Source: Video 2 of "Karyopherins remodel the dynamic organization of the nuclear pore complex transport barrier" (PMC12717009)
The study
The authors use high-speed atomic force microscopy (HS-AFM) to film the central channel of NPCs isolated from budding yeast. Disordered FG domains, anchored to the eightfold-symmetric core scaffold, project into this channel. Many isolated pores also hold a dense body called the central plug (CP).

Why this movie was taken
It is a zoomed-in view of one wild-type NPC with no detectable CP (-CP), for comparison with pores that have one. The pore lies on mica in buffer; which side faces up is unknown. There is no fluorescence: colour is surface height, from blue (-20 nm) through cyan, green, yellow and red to white (5 nm), set relative to the scaffold. The tip scans line by line, so parts of one frame are recorded at slightly different times, and shapes are more reliable along horizontal lines than across them. Single cropped, smoothed panel; 0.15 s per frame, played in real time, printed clock 0.00 to 9.90 s. Scale bar 10 nm.

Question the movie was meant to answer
What does the channel of a pore without a detectable plug look like, and does it change over time?

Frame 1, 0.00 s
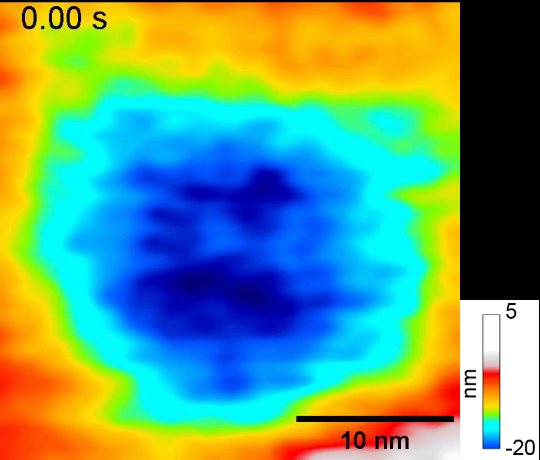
The nuclear pore complex is the gate between nucleus and cytoplasm: an eightfold scaffold encloses a channel into which FG nucleoporins send disordered chains rich in phenylalanine-glycine repeats. From other work, these chains hinder large inert molecules, while transport receptors carry cargo through by binding the repeats briefly and repeatedly [PMC4621360]. How the chains fill the channel is debated, with models ranging from a mobile brush to a cohesive gel, and the central plug may include cargo caught in transit [PMC6238600]. This pore, isolated from yeast and without a detectable plug, lets the tip probe the channel lining itself and test whether it rearranges.

At the start, the channel is open at its centre but not empty. The scaffold rim drops into a basin roughly 20-25 nm across, and no tall body stands in the middle. Low ridges, a few nanometres wide and about 2 nm above the pockets between them, reach inward from the walls and join near the centre. The pockets reach just past the -20 nm end of the height bar, so their exact depth is uncertain. The ridges are probably FG chains, singly or bundled, meeting across the channel. One frame cannot show whether the contact lasts, and because chains may move between scan lines, the ridges' finer edges are uncertain.

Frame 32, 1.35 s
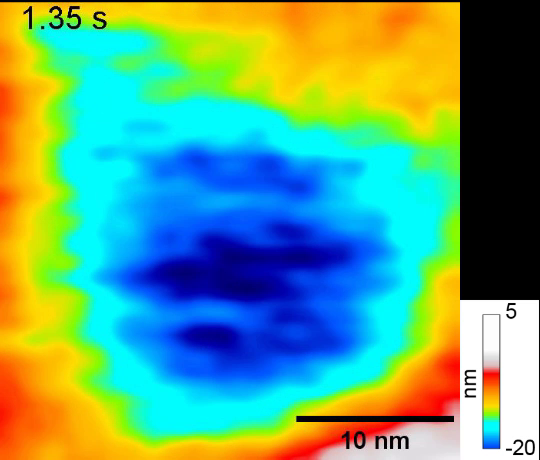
The FG chains rearrange from one scan to the next, while the scaffold around them largely keeps its outline. The ridges that met near the centre at the start do not persist: within 0.15 s the pockets have a new layout, by 1.05 s most of the middle is one broad deep area, and now two low bridges cross the channel above and below a deep central pocket. So the earlier contact was transient. No tall body forms, and no pattern holds between the frames.

Anchored at the wall but free at their tips, the chains probably extend, touch and separate through weak FG contacts. Disordered chains can move in well under a millisecond, so each frame likely catches a patchwork of positions; the bridges' elongation along the scan lines may partly reflect this. Tip contact could also push chains aside. One corner of the rim dips to variable depth, perhaps a flexible part of the scaffold, but its fluctuation shows no clear trend.

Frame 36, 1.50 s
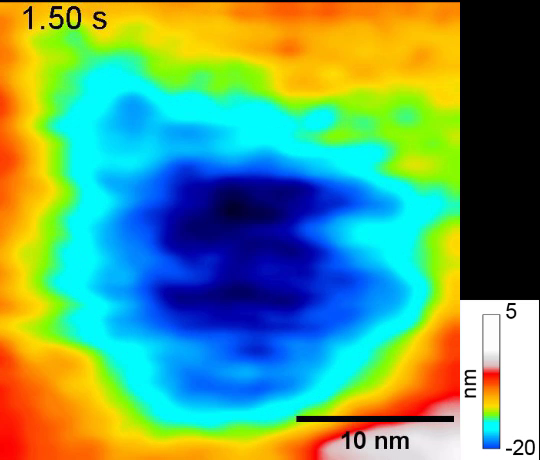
The FG chains that seemed to span the channel have let go or moved aside, so the centre is open again. Within one scan, both low bridges are gone and the separate pockets have merged into one deep area about 10 nm across. A blunt finger reaches a few nanometres inward from the right-hand wall and ends without meeting a partner, with a fainter one opposite, as expected for chains tethered at one end.

The space near the lower wall, which held a deep pocket, is about 1 nm shallower. Chains could have moved there, but this margin was also shallow at 1.20 s and deep at 1.05 and 1.35 s. A change that flips on alternate scans may come partly from the scanning itself.

A broad open centre also appeared near 1.05 s, so the opening looks like a return to an earlier state rather than loss of material. Reversible contacts would explain it better than a fixed mesh at this surface, but so would chains that pass each other without sticking. Chains moving too fast for the tip to register could still occupy the apparent opening.

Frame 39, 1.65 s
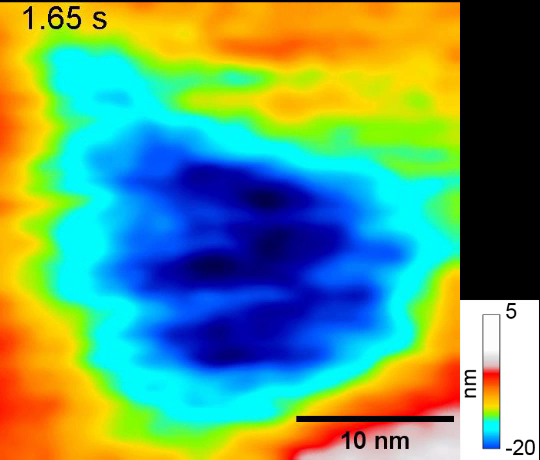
FG chains appear to reach back into the channel from opposite walls, so the broad opening of the previous scan is already being subdivided. A thin ridge, roughly 1-2 nm wide and about 10 nm long, now extends from the left wall across the lower middle. A shorter projection from the right wall approaches it, but a deeper gap still separates them, so this is a partial span rather than a clear contact. The blunt finger that stood on the right wall has gone from its former place; the projection now lies lower, and whether the same chains moved or others took over cannot be told.

The thin ridge lies close to the level of the lower bridge two scans earlier, and the space near the lower wall has deepened again, as it was at 1.05 and 1.35 s. That margin has now flipped on each of four successive scans. Free chains have no reason to keep step with the frame, so the ridge's level and this deepening are probably set partly by scanning. Its length along the scan lines could also reflect motion during the scan. The opening in the middle does not follow the same rhythm as clearly, so chain movement remains the likely cause there.

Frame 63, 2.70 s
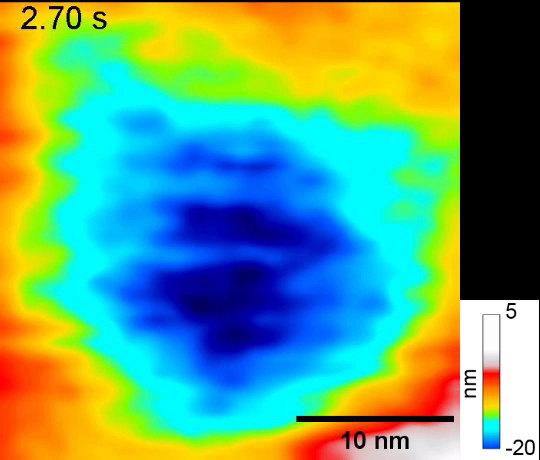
The FG chains keep redividing the channel without settling into a lasting mesh. The partial span is gone within 0.15 s, leaving a broad deep centre. By 2.10 s the shallower margins have advanced from both sides, narrowing the deep zone, and a low ridge crosses its upper half; at 2.25 s the centre is broad again. Now a thin ridge from the left wall crosses the middle and nearly or fully meets a shelf from the right, while the space near the upper wall is shallower.

Each scan bears no likeness to the one before it, or is partly its inverse, whereas scans two apart are weakly alike. Some ridge levels therefore belong to alternate scans and should not be read as different tethered chains taking turns. The rest of the pattern is also lost between scans, which fits mobile chains whose contacts last less than 0.15 s. Such turnover could obstruct large molecules on average while leaving FG repeats accessible to transport receptors, though neither is present to test this. Most ridges run along the scan lines, so chain motion or tip contact during scanning may exaggerate their length. There is still no sign of a plug forming.

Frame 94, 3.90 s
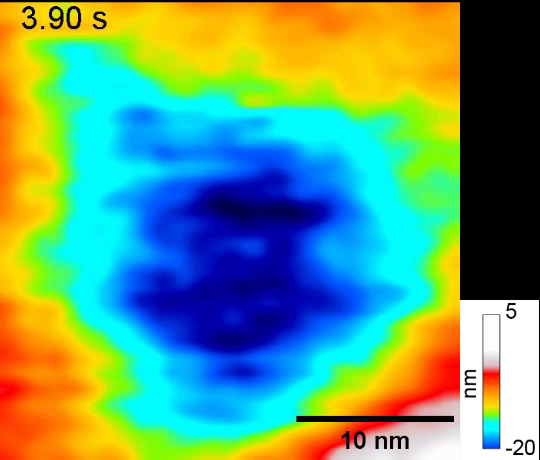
The FG chains keep forming and losing partial spans, and the channel ends this interval broadly open. The ridge that crossed the middle is no longer recognisable within 0.15 s. New projections then divide the space at different levels until, at 3.60 s, a low bridge joins a shelf on the right wall and separates two deep pockets. By 3.90 s that bridge has broken up and the pockets have merged around a small central rise, about 1-2 nm wide and 1 nm or slightly more high, with no visible link to the wall.

Because FG chains are tethered, the rise could be a chain tip or brief tangle whose connecting segment lies deeper or moves too fast to register. It is compact rather than drawn out along the scan lines, but it is not far above the height noise, and it is far too small and low to be a plug.

The right-hand projection stands at a similar level at 3.60 and 3.90 s, yet is 1-2 nm lower at 3.45 and 3.75 s. It appears on alternate scans, so scanning may contribute, and the recurrence is weak evidence for a preferred chain position.

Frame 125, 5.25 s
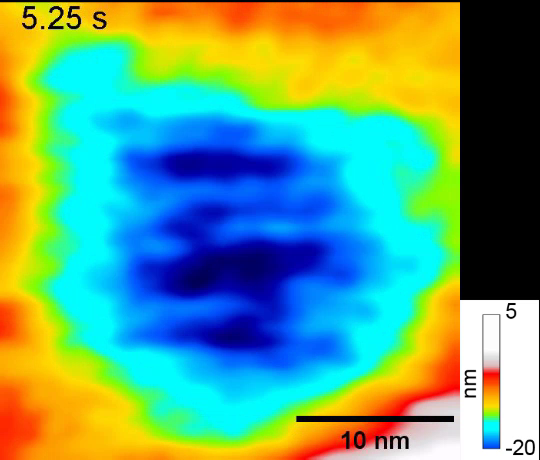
The FG channel lining first fills on its upper side, then opens and divides again, without building a plug. The small central rise is gone by 4.05 s, when the upper half of the channel has become about 1.5 nm shallower. That shallow zone ends at a straight edge along the scan lines, so part of the change may have occurred between neighbouring lines. At 4.20 s a ridge crosses higher up and the deepest zone is among the smallest seen so far. Chains may have gathered there briefly, because by 4.95 s a broad deep centre has returned, with one faint bridge below it. At 5.25 s low ridges cross or nearly cross at several levels: the upper one spans the channel, while a lower one from the left wall stops at a narrow gap before a shelf on the right. Stacked ridges may be separate chains, or one mobile chain caught on successive scan lines, so their number should not be read as a chain count.

The right-hand projection stands high at 4.20, 4.50, 4.80 and 5.10 s and lower in every scan between. From 3.45 s on, this alternation has not missed a scan. Chains released from each other would not keep time with the frame, so the return is probably imposed by scanning and does not show a position preferred by a tether.

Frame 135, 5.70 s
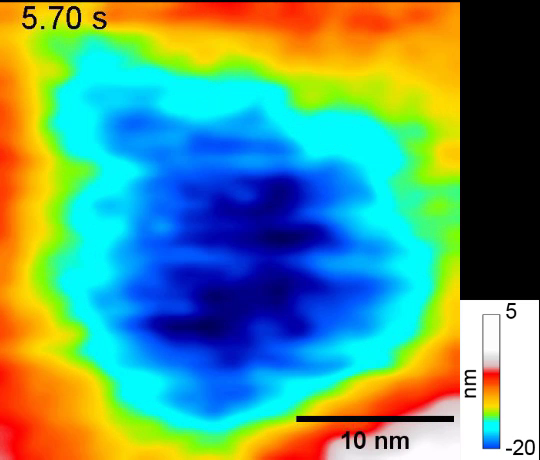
The FG chains clear most of the channel over two scans, then begin dividing it again. At 5.40 s fewer ridges remain: a projection from the right wall partly separates two deep pockets, while a low ridge crosses near the lower wall. By 5.55 s the pockets have merged into a deep area about 10 nm across, and the middle lies about 1.5 nm deeper below the flat scaffold than at 5.25 s. At 5.70 s thin ridges reach in from opposite walls and nearly or just meet across the middle, the left one fainter, and another low ridge closes off a shallower space near the upper wall.

The heavily divided state was therefore no step toward a stable mesh. Its ridges could have been lost through contacts breaking independently, without any coordinated opening. A small rise, roughly 1-2 nm wide, now sits within the upper deep area, resembling the one at 3.90 s. It could be another passing chain tip or tangle, though it is small enough for height noise to contribute; a loose plug fragment would be expected to persist or be seen drifting.

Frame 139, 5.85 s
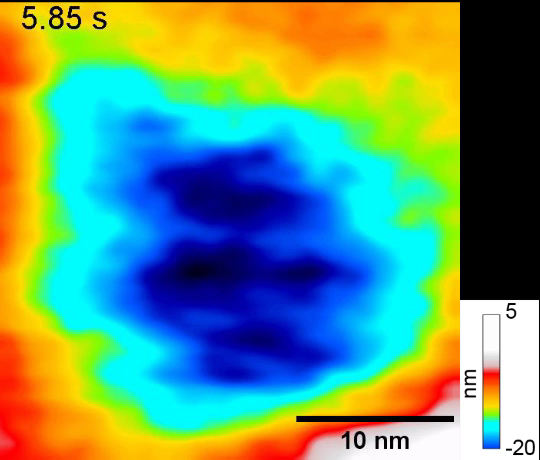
The channel nearly exchanges its ridges and pockets within one scan, so the FG chains do not clearly hold the earlier span. A low ridge from the left wall again nearly or just meets a broader shelf from the right, but it runs about 1-2 nm higher, where a pocket lay at 5.70 s. One of the deepest pockets now lies close to the former ridge. The same chains may have shifted, other chains may have taken their place, or the height pattern may have been displaced by scanning; the frames cannot separate these. Near the lower wall the earlier shallow ridge has given way to a deep pocket, crossed by a faint slanting ridge. Such swaps between successive scans have recurred, which makes scanning a serious candidate here.

The channel stays deep overall despite the new layout. The small rise in the upper pocket is gone after one scan, which is more like a passing chain tip, tangle or height noise than a lodged plug fragment. A faint, elongated rise now lies about 8 nm away in the lower channel, but nothing links the two.

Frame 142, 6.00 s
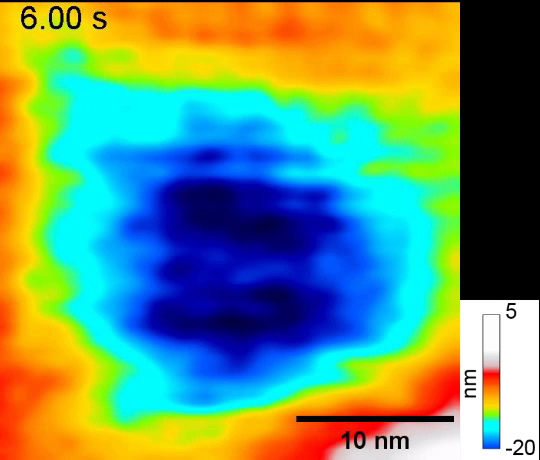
The FG chains show no contact across the middle that lasts to this scan, although the channel remains as deep overall as before. Where the left ridge nearly or just met the right shelf, one of the deepest pockets now lies. About 2 nm lower there are only faint, broken rises, including one roughly 3-4 nm long with no clear link to either wall. This could be the old span after sinking and loosening, or a different chain segment whose tether lies deeper.

A low ridge now crosses below the upper wall, joining a shelf on the right and cutting off a narrow slit. Its straight lower edge follows the scan lines, so chains may have moved between neighbouring lines. The space at the lower wall has become shallower again, as it was two scans earlier, and the faint elongated rise there has given way to a deep pocket.

Ridges and pockets have thus traded places on two successive scans. Local movement of tethered chains could contribute, but the alternation at the lower wall points at least partly to scanning. No plug forms.

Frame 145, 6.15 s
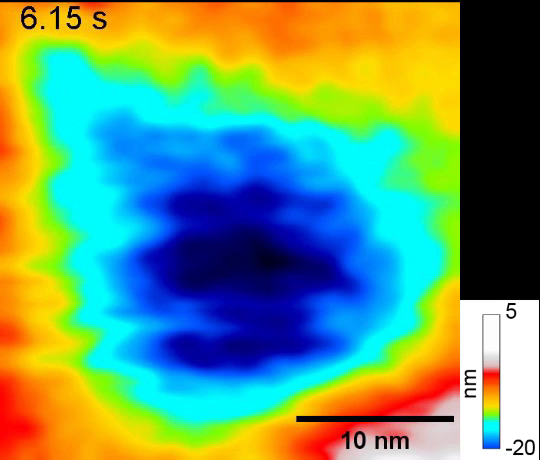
The middle of the channel is clear again, with FG chains detected mainly toward its margins. The faint, broken rises that lay there one scan earlier are gone, and one of the deepest pockets now fills their place, about 10 nm across. Loose segments that vanish within 0.15 s look more like passing chains or height noise than a settled remnant of the old span.

Closer to the lower wall, a thin ridge from the left reaches about 6-7 nm inward, and a shelf stands opposite on the right. A deeper gap of several nanometres separates them, so they make no clear contact. Under the upper wall, the narrow slit has given way to a broader, shallower zone, possibly chains spread along that margin.

The lower margin is deep again, completing a sequence of shallow, deep, shallow, deep since 5.70 s, so its reversal probably owes more to scanning than to chains. The upper and lower rims also shift roughly 1 nm the same way. The loss of the small rises is less tied to this rhythm and may be real chain movement. No plug forms.

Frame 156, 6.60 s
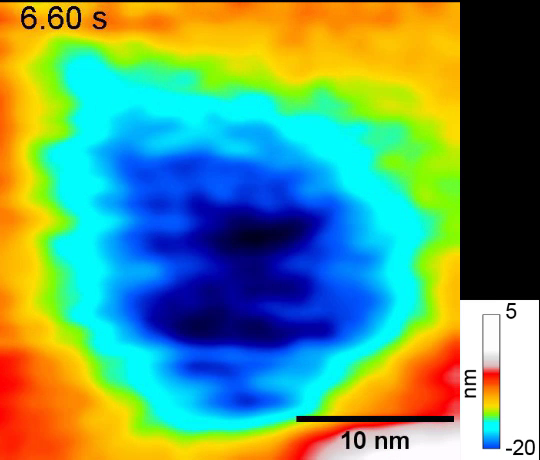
The FG chains seem to split the open centre again and end the interval by closing off the space near the lower wall. Within 0.15 s a fading ridge from the left wall divides the broad opening into two deep pockets, and the lower space fills. By 6.45 s that ridge is no longer distinct; chains crowd in from the right instead, pushing the deep zone toward the left while the lower space deepens again.

At 6.60 s short projections from opposite walls face each other across a deep gap of a few nanometres, without clear contact. A low bridge does cross nearer the lower wall, cutting off small, shallower pockets. Its straight upper edge follows the scan lines, so its shape may be partly motion.

The lower space has been deep at 6.15 and 6.45 s and shallow at 6.30 and 6.60 s, and scans two apart resemble each other more than successive ones. Filling that switches sides on every scan is therefore better explained by scanning than by chains swinging around their tethers. The crowding from the right at 6.45 s could still be a local chain movement. No plug forms.

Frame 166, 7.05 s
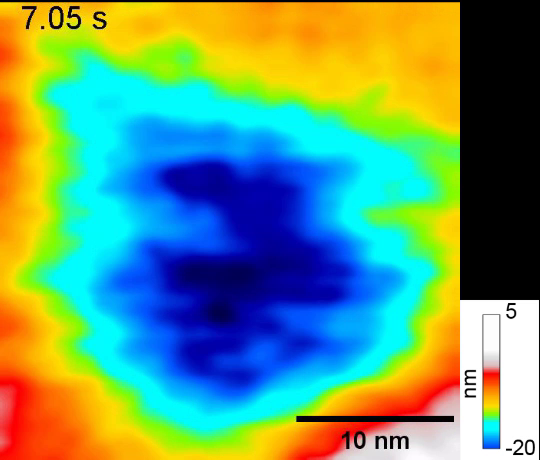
The FG chains appear to span the channel for a single scan. At 6.75 s a thin bridge crosses the middle, standing about 2 nm above the two deep pockets it separates and about 1 nm above where opposed projections had faced each other across a gap. It is thick at both walls and narrows to roughly 1 nm between them, as expected if chains from opposite sides met, though it runs along the scan lines and motion may thin or lengthen it. The bridge near the lower wall has gone, so that area is deeper, in step with the earlier alternation.

By 6.90 s only a faint, low band remains between two deep areas, consistent with a contact broken within 0.15 s. At 7.05 s a blunt finger, about 3 nm thick, reaches some 6 nm inward from the left wall and stops 4-5 nm short of a shelf opposite. It lies within about 1 nm of the bridge's left arm, missing only in the scan between. The finger could therefore be the same group of chains after the contact broke, seen on alternate scans, or a new bundle. Lower down, chains extend from the right wall beside small rises. No plug forms.

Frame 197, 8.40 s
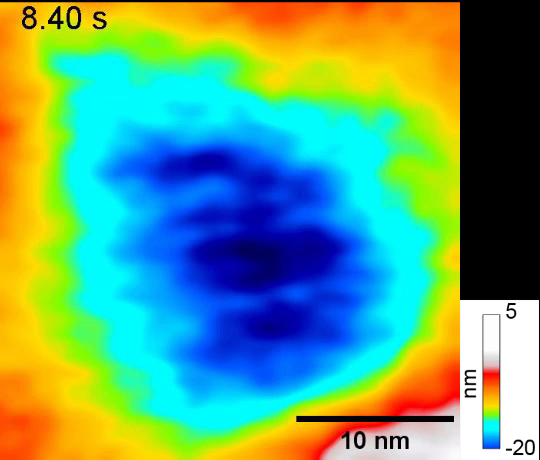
The FG chains leave the channel broadly open through most of this interval, then crowd back in from the sides. The blunt finger on the left wall is gone by 7.20 s, when low ridges from both sides divide the middle. From 7.50 to 7.95 s the centre is one broad deep area, reaching the deepest levels seen so far, with only faint ridges in it. A projection from the right wall makes it shallower at 8.10 s, but at 8.25 s the broad deep centre is back.

The channel has stayed deeper than its earlier average since about 5.55 s, even while individual ridges came and went. Overall openness can thus outlast single contacts by many scans, perhaps because several chains lie against the wall or deeper. A change in the tip or in height levelling could mimic this, since the measured scaffold level shifts slightly too.

By 8.40 s the open state ends within one scan. The lower-left margin thickens by a few nanometres, although part of the left rim also shifts inward by 0.5-1 nm. A ridge from the left subdivides the upper channel, and a low, uneven bridge separates two deep pockets below. No plug forms.

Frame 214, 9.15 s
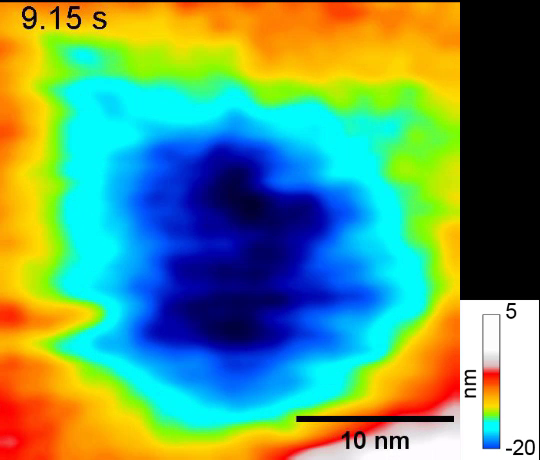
The FG chains hold a divided state for two scans, lose it, and leave the channel broadly open. At 8.55 s low ridges cross or nearly cross at several levels, and the pattern resembles that of 8.40 s more than any two earlier successive scans resemble each other. The shared feature is mainly the thickened lower-left margin. By 8.70 s much of this has merged into larger deep areas, yet at 8.85 s a low bridge again separates deep pockets. At 9.00 s chains crowd inward from the right, and by 9.15 s one deep zone runs roughly 13 nm along the channel, interrupted only by a faint ridge from the left.

The lower-left thickening is therefore one of the few arrangements that outlasts a scan. It falls by about 2 nm at 8.70 s, returns partly at 8.85 s and is gone by 9.00 s. The rim beside it does not retreat when it first falls, so chains gathering there remain a possible cause, with scan distortion as the alternative.

Near there, a narrow projection juts in at 9.15 s, after related streaks at 8.70 and 9.00 s. It stands at scaffold height, so a flexible scaffold element or tip-dragged material is likelier than a channel FG chain; its alignment with the scan lines also allows an artefact. No plug forms.

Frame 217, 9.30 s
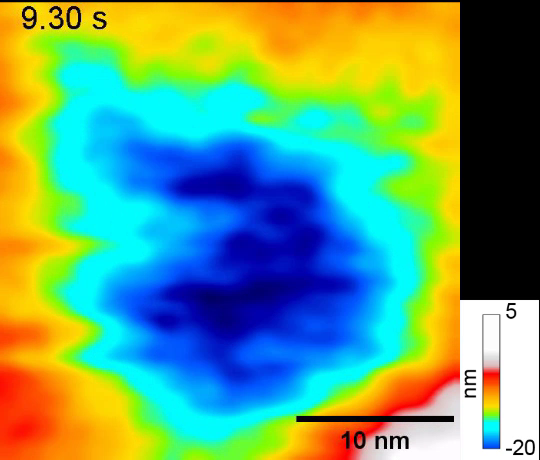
The FG chains crowd back in from the left wall and break up the long deep zone within one scan. A broad shelf now fills several nanometres of the left middle and tapers toward the centre, close to where only a faint ridge lay at 9.15 s. It is thicker than most earlier ridges, so several chains probably gathered there, though the adjoining rim also bulges inward and may have carried their anchors with it. Low rises beyond its tip separate small pockets, but no clear span reaches the right wall. Chains also make the upper-right margin and lower-right channel shallower, while a deep band persists across the lower middle.

The scaffold-height projection at lower left remains, blunter and about 1 nm lower, and a second inward point appears some 5 nm above it. Its recurrence makes a purely single-scan artefact less likely, but a flexible scaffold element and tip-dragged material both remain possible. No plug forms.

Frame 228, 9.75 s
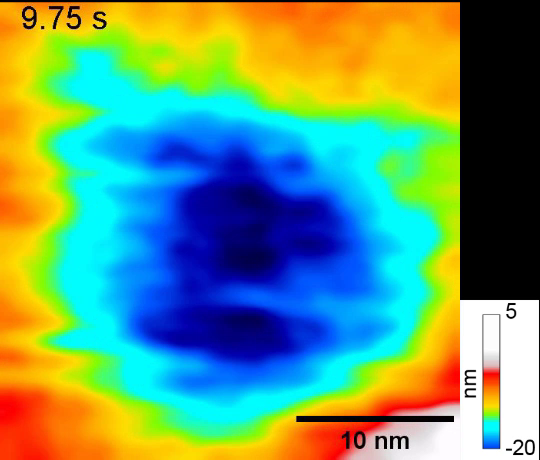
The FG chains release the left shelf, open the centre for two scans, then begin dividing it again. By 9.45 s the shelf has largely withdrawn, leaving a broad deep area and a deeper pocket below, separated by a faint low band. Its loss within one scan fits a transient gathering of chains rather than a lasting condensate. At 9.60 s the band is gone and the deep zone is about 10-12 nm across, while chains make the lower-right margin shallower.

At 9.75 s a low ridge about 1-2 nm thick reaches from the right wall across the lower middle and fades toward the left, nearly or weakly spanning the channel. It stands over 1 nm above the deep areas on either side, so it is more than the usual height flicker. It lies close to the 9.45 s band and was absent between them. Because ridges have tended to reappear on alternate scans, this recurrence does not show that chains return to a position set by their tethers, and its length follows the scan lines.

The scaffold-height projection at lower left is no longer distinct by 9.45 s, so it was no lasting displacement of the scaffold. No plug forms.

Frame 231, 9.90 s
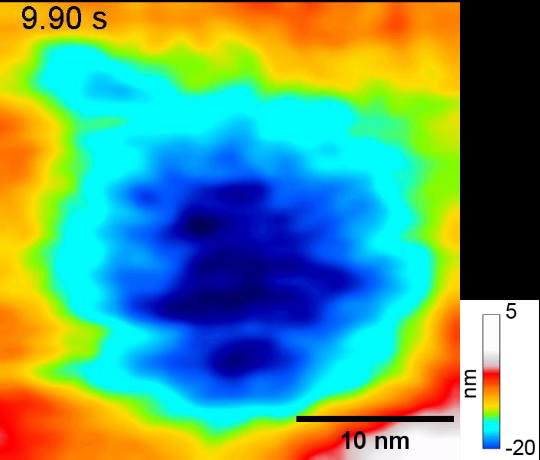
The FG chains end the record as they began, dividing an open channel without plugging it. The deep middle now stretches roughly 9 nm along the channel, past where the 9.75 s ridge lay, and chains make the zone under the upper wall shallower. Closer to the lower wall, a low bridge spans both sides and cuts off a small deep pocket. It lies about 2-2.5 nm from the former ridge. Because nearby landmarks on both side walls shift the same way by about 1.5-2 nm, this may be the same contact displaced by drift or scan distortion rather than new chains.

Over 9.9 s, the fine pattern of this channel is lost from nearly every scan to the next, larger openings reverse, and no plug assembles. That fits tethered, mobile chains better than a fixed mesh at this surface. The support is limited, because a banded height pattern flips on alternate scans across the channel and its side walls. Height in the channel flickers by about 0.7 nm against 0.5 nm on flat scaffold, so only the taller spans stand clearly above noise. Whether chains bind where ridges meet is not reported, and chains faster or deeper than the tip can follow remain unseen.

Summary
The nuclear pore scaffold anchors disordered FG chains around a channel. From other work, these chains hinder large inert molecules while letting transport receptors through, and their repeats move locally within nanoseconds even in cohesive phases [PMC8938434]. In this isolated yeast pore without a detectable plug, low ridges probably made by chains reach inward, meet and vanish, while the scaffold largely keeps its outline. At 0.00 s they divide a basin about 20-25 nm across; by 1.05 s its centre is broadly open. Partial or complete spans recur, including 2.70, 3.60 and 6.75 s, and most are unrecognisable in the next scan. The upper channel fills briefly at 4.05 s, and heavily divided states at 5.25 and 8.55 s give way to open ones. From 5.55 to 8.25 s the channel is deeper on average. At 9.90 s a low bridge cuts off one pocket below a deep middle. No plug assembles. Part of the change is not chain motion: a banded pattern flips on every second scan. Chain identity and binding are inferred from height alone.

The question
A pore without a detectable plug has a deep, bowl-shaped channel, lowest at its centre, with shallower margins, low ridges and small rises. Within 5 nm of the centre nothing rises closer than about 5 nm to the flat scaffold, whereas in the paper's plug-bearing wild-type pore a body near scaffold height is present throughout. The surface does change: the joined ridges at 0.00 s, the filled upper half at 4.05 s, the span at 6.75 s, the open centre at 7.65 s and the divided channel at 8.40 s show this. The movie answers clearly that no plug appears and that no ridge pattern lasts. It answers only partly how much of the change is FG chains. Once the alternating bands are removed, the fine flicker in the channel is close to that on scaffold, and in the paper's FG-deleted pore without a plug the two are also similar. Heights are levelled in every frame, scanning can stretch ridges, and one pore cannot show what is typical.

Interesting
First, bands about 6 nm apart flip on alternate scans and carry about a third of the pattern's variance in the channel. A right-wall projection stands high at 3.60, 3.90, 4.20, 4.50, 4.80 and 5.10 s and low in every scan between. This looks like a position favoured by a tether but is probably imposed by scanning, since the bands also cross the side walls. Confidence is high for the rhythm, moderate for its origin. Change the frame rate, and rotate the scan direction.

Second, the middle lies about 0.8 nm deeper below the flat scaffold from 5.55 to 8.25 s, about 19 scans, while single ridges last about one. Neighbouring chains may withdraw together for seconds. Confidence is moderate that the height differs, low on the cause, because the tip or levelling could have changed. Compare many pores with simulated independent chains, and monitor tip force.

Third, the upper-left rim corner is a standing low notch, deepest at 9.90 s, but it fluctuates no more than other parts of the rim and has no memory between scans. A tilted or partly missing scaffold element is thus as plausible as a flexible one. Confidence is moderate that it persists, low on the cause. Compare averaged maps of many pores, with and without mild crosslinking.

